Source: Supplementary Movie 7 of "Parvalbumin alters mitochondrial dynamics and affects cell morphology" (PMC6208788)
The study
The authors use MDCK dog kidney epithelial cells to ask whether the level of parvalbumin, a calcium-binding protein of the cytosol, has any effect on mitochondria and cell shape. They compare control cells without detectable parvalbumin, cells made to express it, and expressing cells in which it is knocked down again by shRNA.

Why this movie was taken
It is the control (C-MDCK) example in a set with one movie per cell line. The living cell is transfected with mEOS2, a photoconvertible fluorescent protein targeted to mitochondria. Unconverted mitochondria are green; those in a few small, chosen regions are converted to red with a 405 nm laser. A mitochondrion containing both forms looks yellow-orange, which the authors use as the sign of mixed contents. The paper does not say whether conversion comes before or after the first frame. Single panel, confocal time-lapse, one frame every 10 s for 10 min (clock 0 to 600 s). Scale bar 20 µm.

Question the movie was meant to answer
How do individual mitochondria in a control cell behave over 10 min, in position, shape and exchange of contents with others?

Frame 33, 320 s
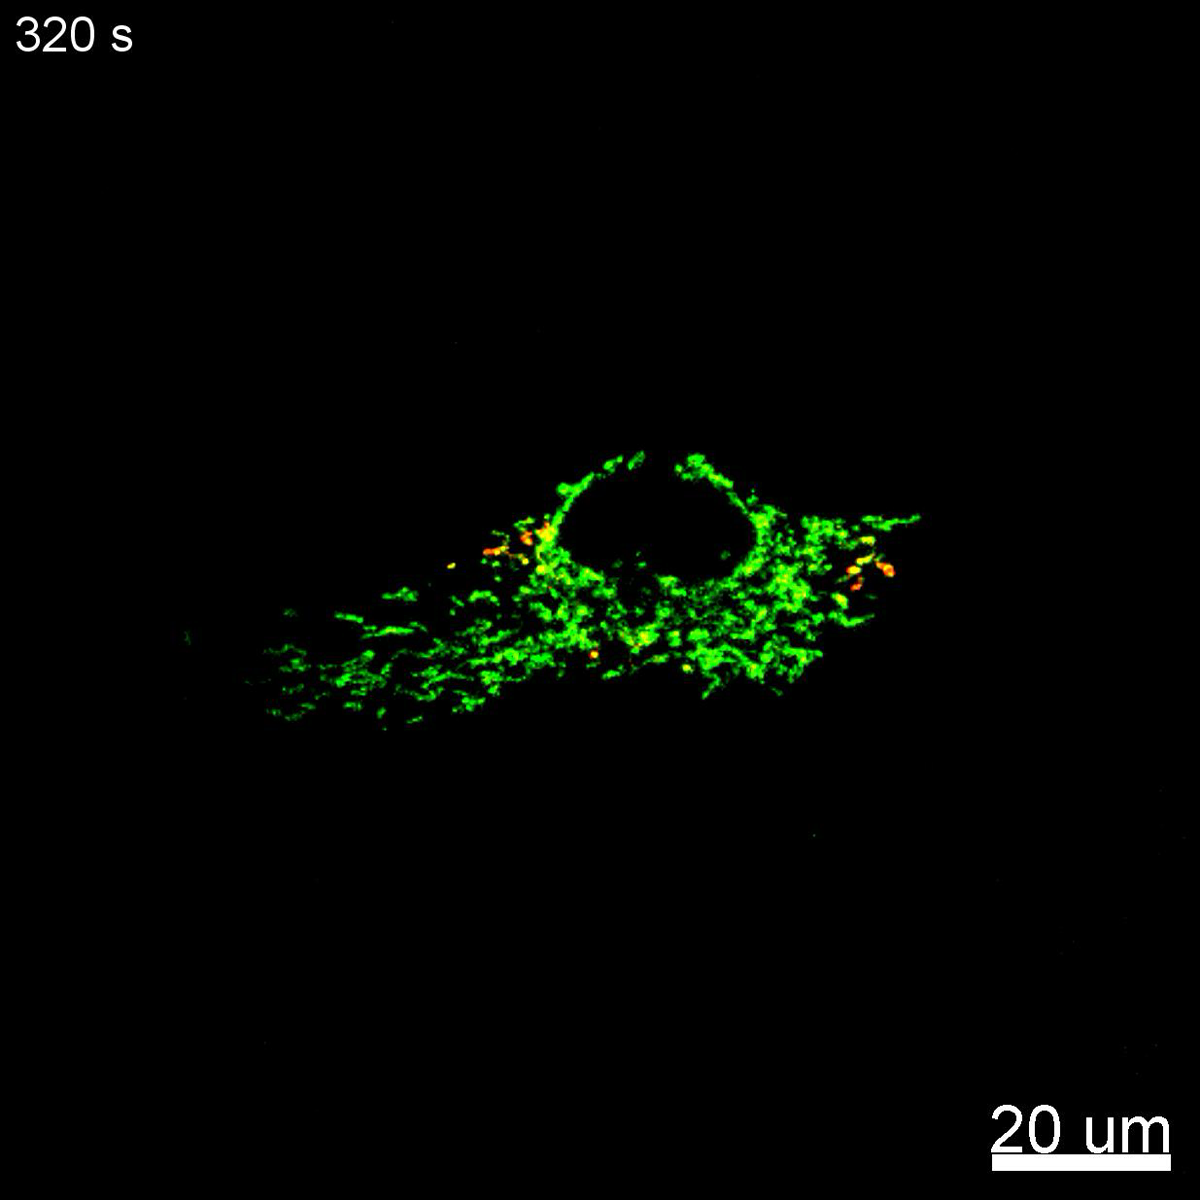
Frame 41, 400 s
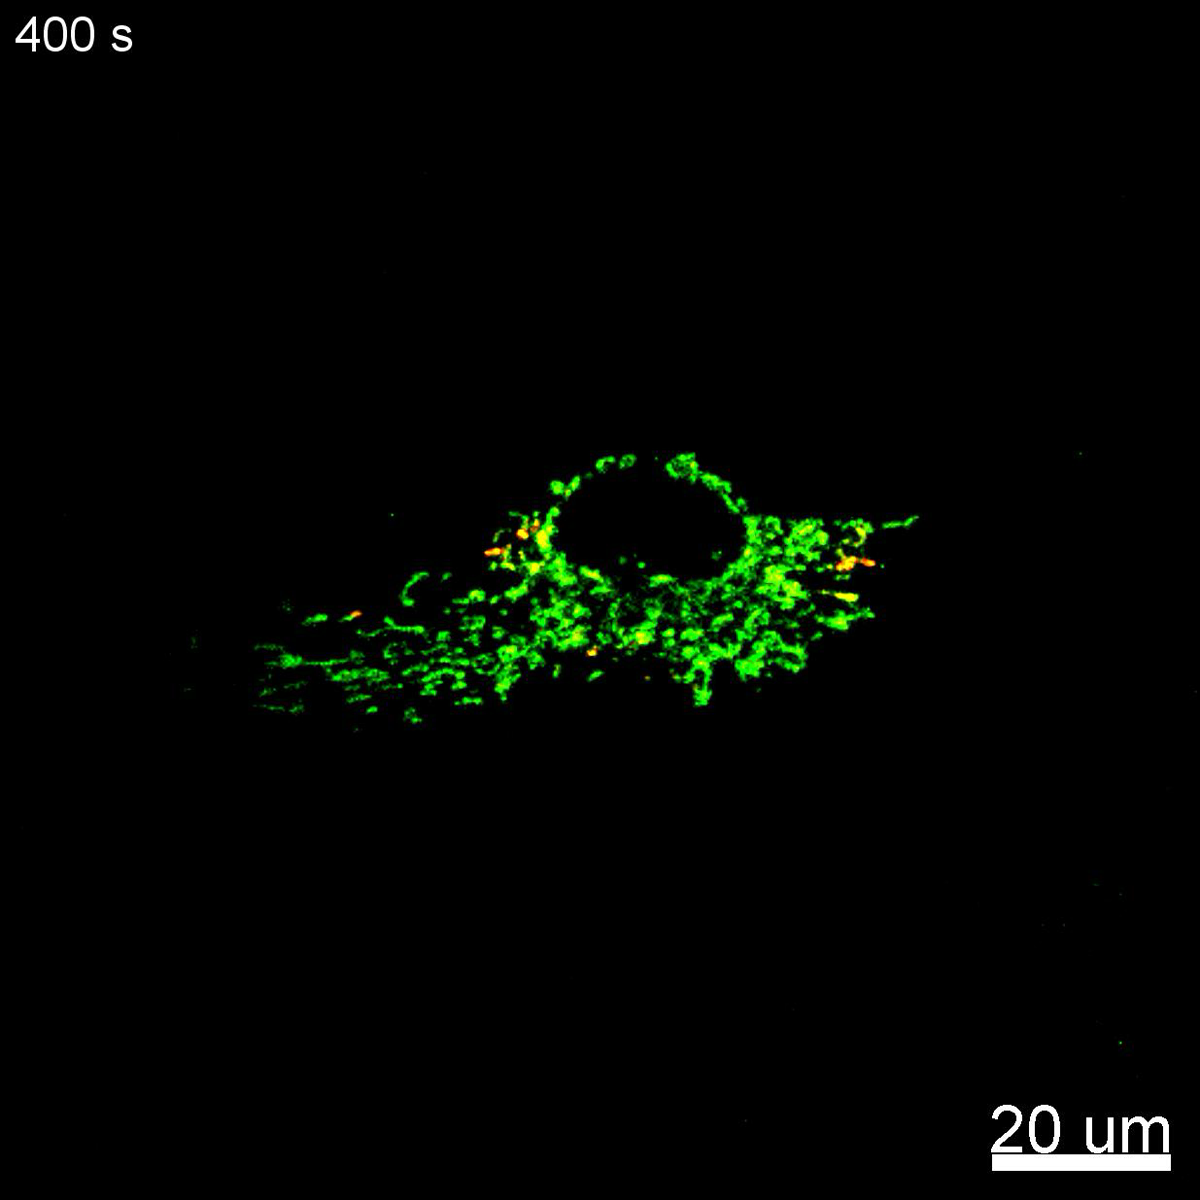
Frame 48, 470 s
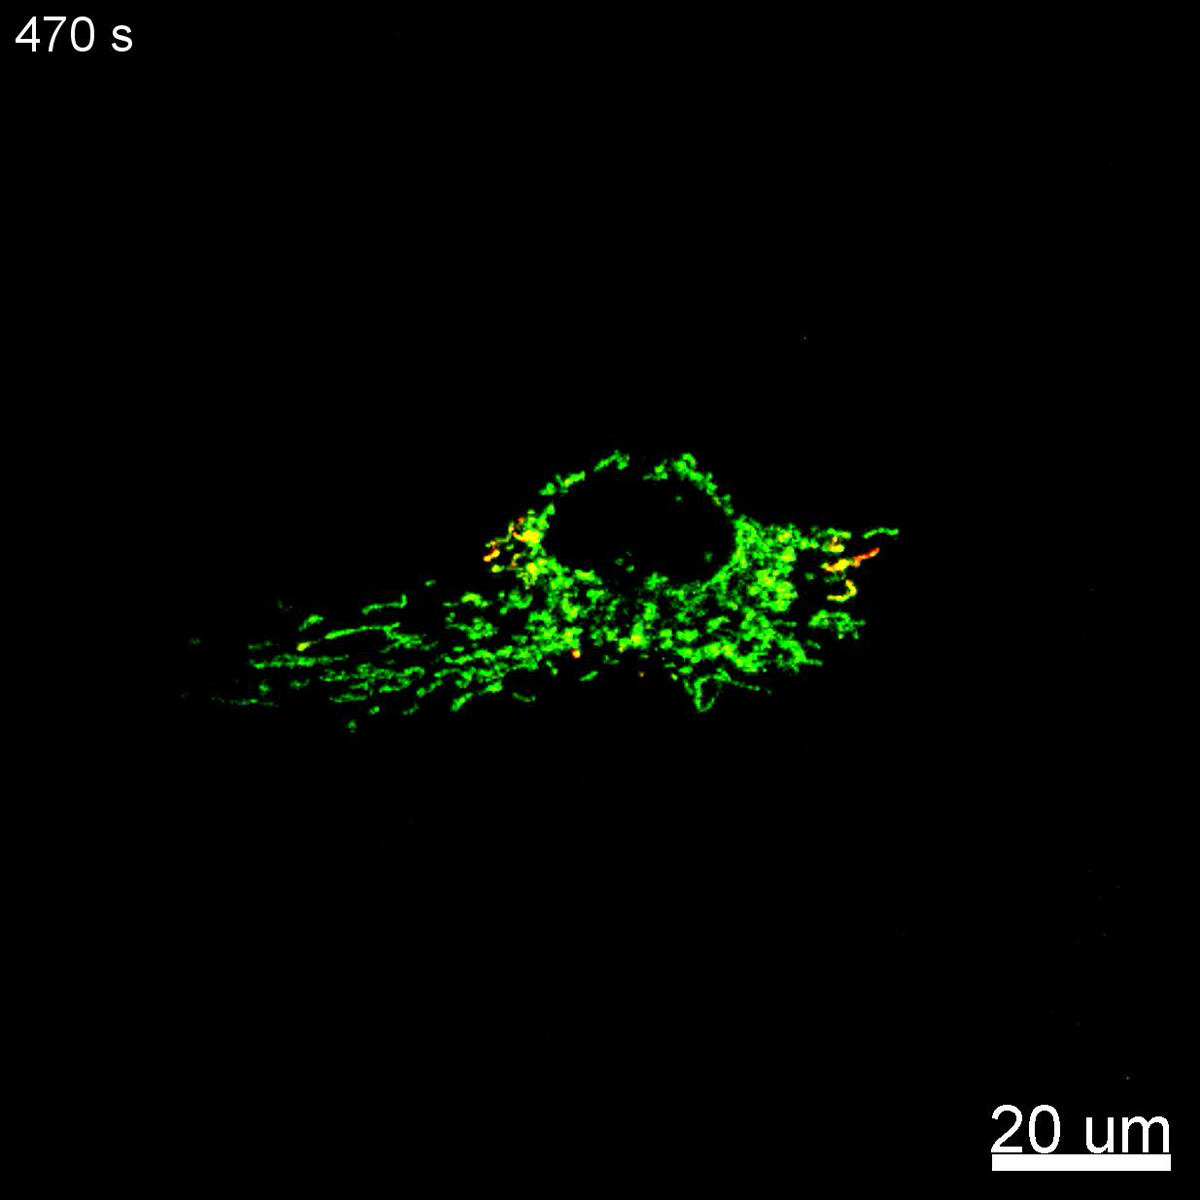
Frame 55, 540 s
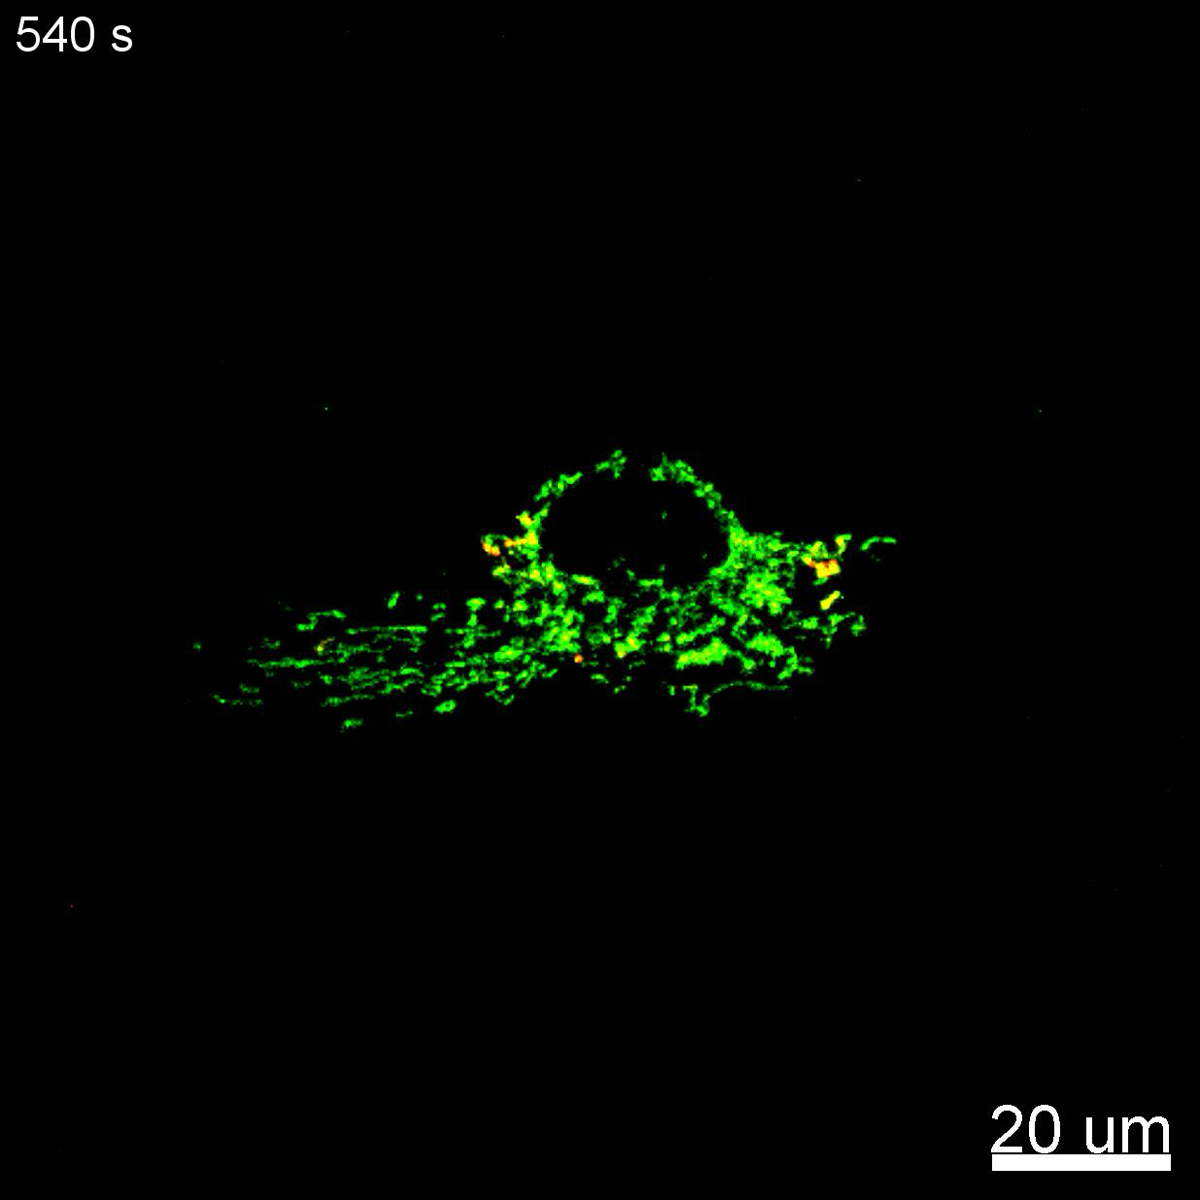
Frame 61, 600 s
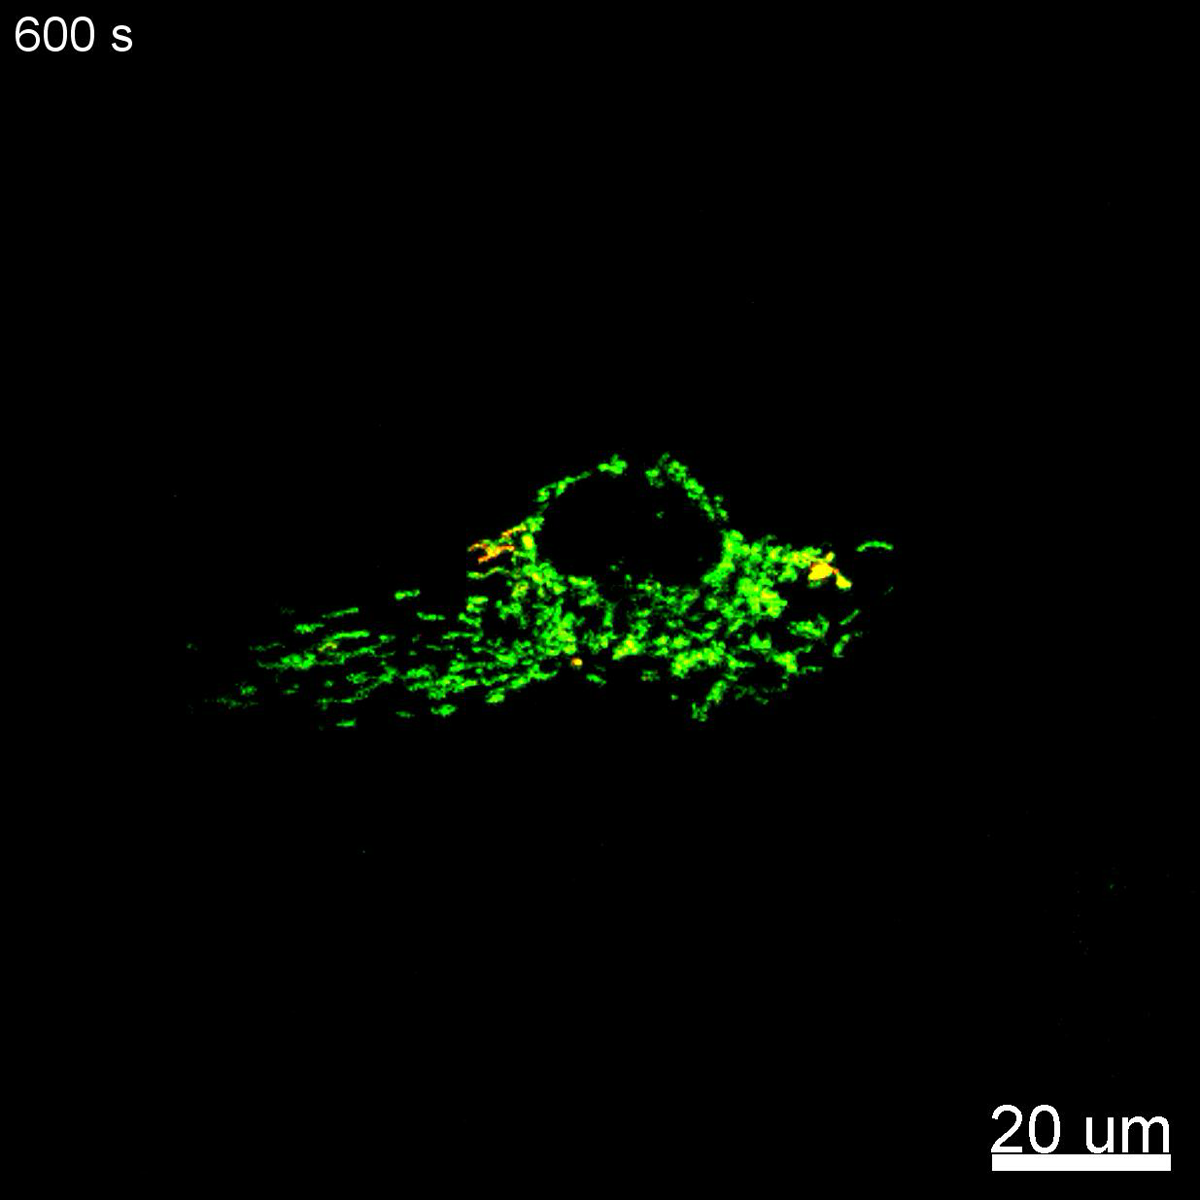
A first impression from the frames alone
Two mitochondria keep different contents while end to end, then look mixed after one recoils. At 470-490 s the stretched outer mitochondrion is still mainly converted mEOS2 while it lies end to end with a much more mixed partner, and the difference in their ratio persists. By 510 s it has shortened and the compact cluster looks mixed, with little of the strongly converted signal still distinct. Free matrix protein equalizes within seconds in a continuous compartment, so the earlier contact was probably not open. Fusion may have occurred around the recoil, which raises the possibility that releasing tension or changing from end-to-end to side-by-side contact allows fusion. Plain overlap after folding is the main alternative.

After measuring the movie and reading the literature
Two mitochondria overlap without clearly mixing
In one cell a red-tagged mitochondrion touches a yellow neighbour without sharing contents, seems to lose its red for about ten seconds as it moves over or beside it, and then a red piece shows again on the other side, which fits overlap better than fusion.

The decisive tests, a z-stack and a count of recoils against mixing events, cannot be run here; everything below concerns one pair in one cell.

The first reader saw two tagged mitochondria keep different colours while end to end, then look mixed after the outer one recoiled, and suggested that released tension permits fusion. The first half holds; the second does not.

At 470-490 s a thin red-orange mitochondrion abuts a thick yellow one. Clipping could mislead, but in unclipped pixels the red share is 0.69-0.76 in the outer and 0.45-0.47 in the inner. They had been apart at 440-460 s. Since free matrix protein equalises quickly through an open connection (established knowledge), the junction was probably closed (inference).

Between 490 and 510 s the visible red streak shortens from 36 to about 10 px, but it is 27 px at 530 s, so some of the recoil may be movement behind or along the partner. At 500 s red is still a separate ridge on the yellow body. Strong red dips to 27 px at 510 s, the frame on which the claim rests, then returns to 70 at 520 s and 98 at 550 s. No other strongly red object was nearby at 470-490 s. A rigid slide of the outer mitochondrion over its partner, with no mixing, reproduces both dip and return; complete mixing would leave 4 px. Overlap is therefore the best account, about 78%.

Some measurements go the other way. The later red arm is less red at 530, 540 and 560 s (0.56-0.61), and by 600 s equals the partner (0.44). Its identity is not traceable through 510 s. Partial fusion, or fusion about 90 s after the recoil, stays open at about 17%.

The measurement does find mixing where it occurs. In movie 10, the authors' own fusion example, green-dominated area in the joined pair goes from 18% to 2% to 0% in 20 s and stays at 0-3%, while a neighbour is unchanged. No recoil preceded that single event. Nothing like recoil then mixing was seen in movies 8-10, but events were not counted, and the touching pair in movie 9 has matching colours and tests nothing.

The source paper already defines and plots contacts without colour change, about five times commoner than fusion in these cells. Abutting mitochondria that keep matrix protein apart are also reported in PMC3981180. The useful remainder is a caution: in a single clipped plane, a yellow look lasting one frame should not be scored as fusion unless it persists.

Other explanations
1. Partial fusion near 500-540 s, or fusion late (590-600 s). About 17%. For: arm ratio 0.56-0.61 in three frames and 0.44 at frame 61; strong red ends at 29 px. Against: red rises again to 98 px at frame 56 and ratio to 0.82 at 59; overlap with the green and yellow neighbours also lowers it. If fusion came at 590-600 s it came about 90 s after the recoil, not with it.
2. Fusion caused by the recoil or by the change to side-by-side contact, as proposed. About 3%. For: temporal order only, n = 1. Against: full mixing predicts 4 strong-red px, 27-98 seen at frames 52-58; the mixing event in movie 10 had no recoil.
3. One continuous mitochondrion whose colour varies with thickness and clipping. About 1%. Against: unclipped ratios differ; separate at frames 45-47.
4. Channel misregistration. About 1%. Against: best shift 0,0 in five frames; 0-1 strong-red px on a yellow mitochondrion nearby in six of seven frames (6 px in the seventh).

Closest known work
PMC6208788 (source, opened): same class of event, contact without colour change, counted in the same cell line; differs in not describing this pair or the recoil.
PMC3981180 (opened, passages; nearest outside paper): contiguous mitochondria equilibrate potential and pH without mixing matrix paGFP; same in showing abutting mitochondria with separate matrix protein, differs in measuring electrical coupling, with no stretch or recoil.
PMC3359327 (opened, passages): fusion/fission sequences in HeLa and MEF, checked by photoactivation; no test of tension or contact geometry in the passages read.
PMC3486901 (abstract only, not opened): tip-to-tip and tip-to-side fusion as dominant reactions.
Left as new: nothing supported; only the untested idea that recoil favours fusion.

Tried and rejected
Signal conservation: unusable, about 20% of red and 30% of green pixels clip. Mean ratio of the whole cluster (0.514, 0.496, 0.487, 0.495 at frames 50-53): uninformative, includes other mitochondria. Clipping as sole cause of the colour difference and channel offset: rejected. Movie 9 as a contact control: at frames 22-30 a tagged pair touches and parts, but both are orange-red, so it cannot test mixing; dropped. Not runnable: z-overlap, outer-membrane marker, recoil-versus-mixing statistics. First crop missed the pair.

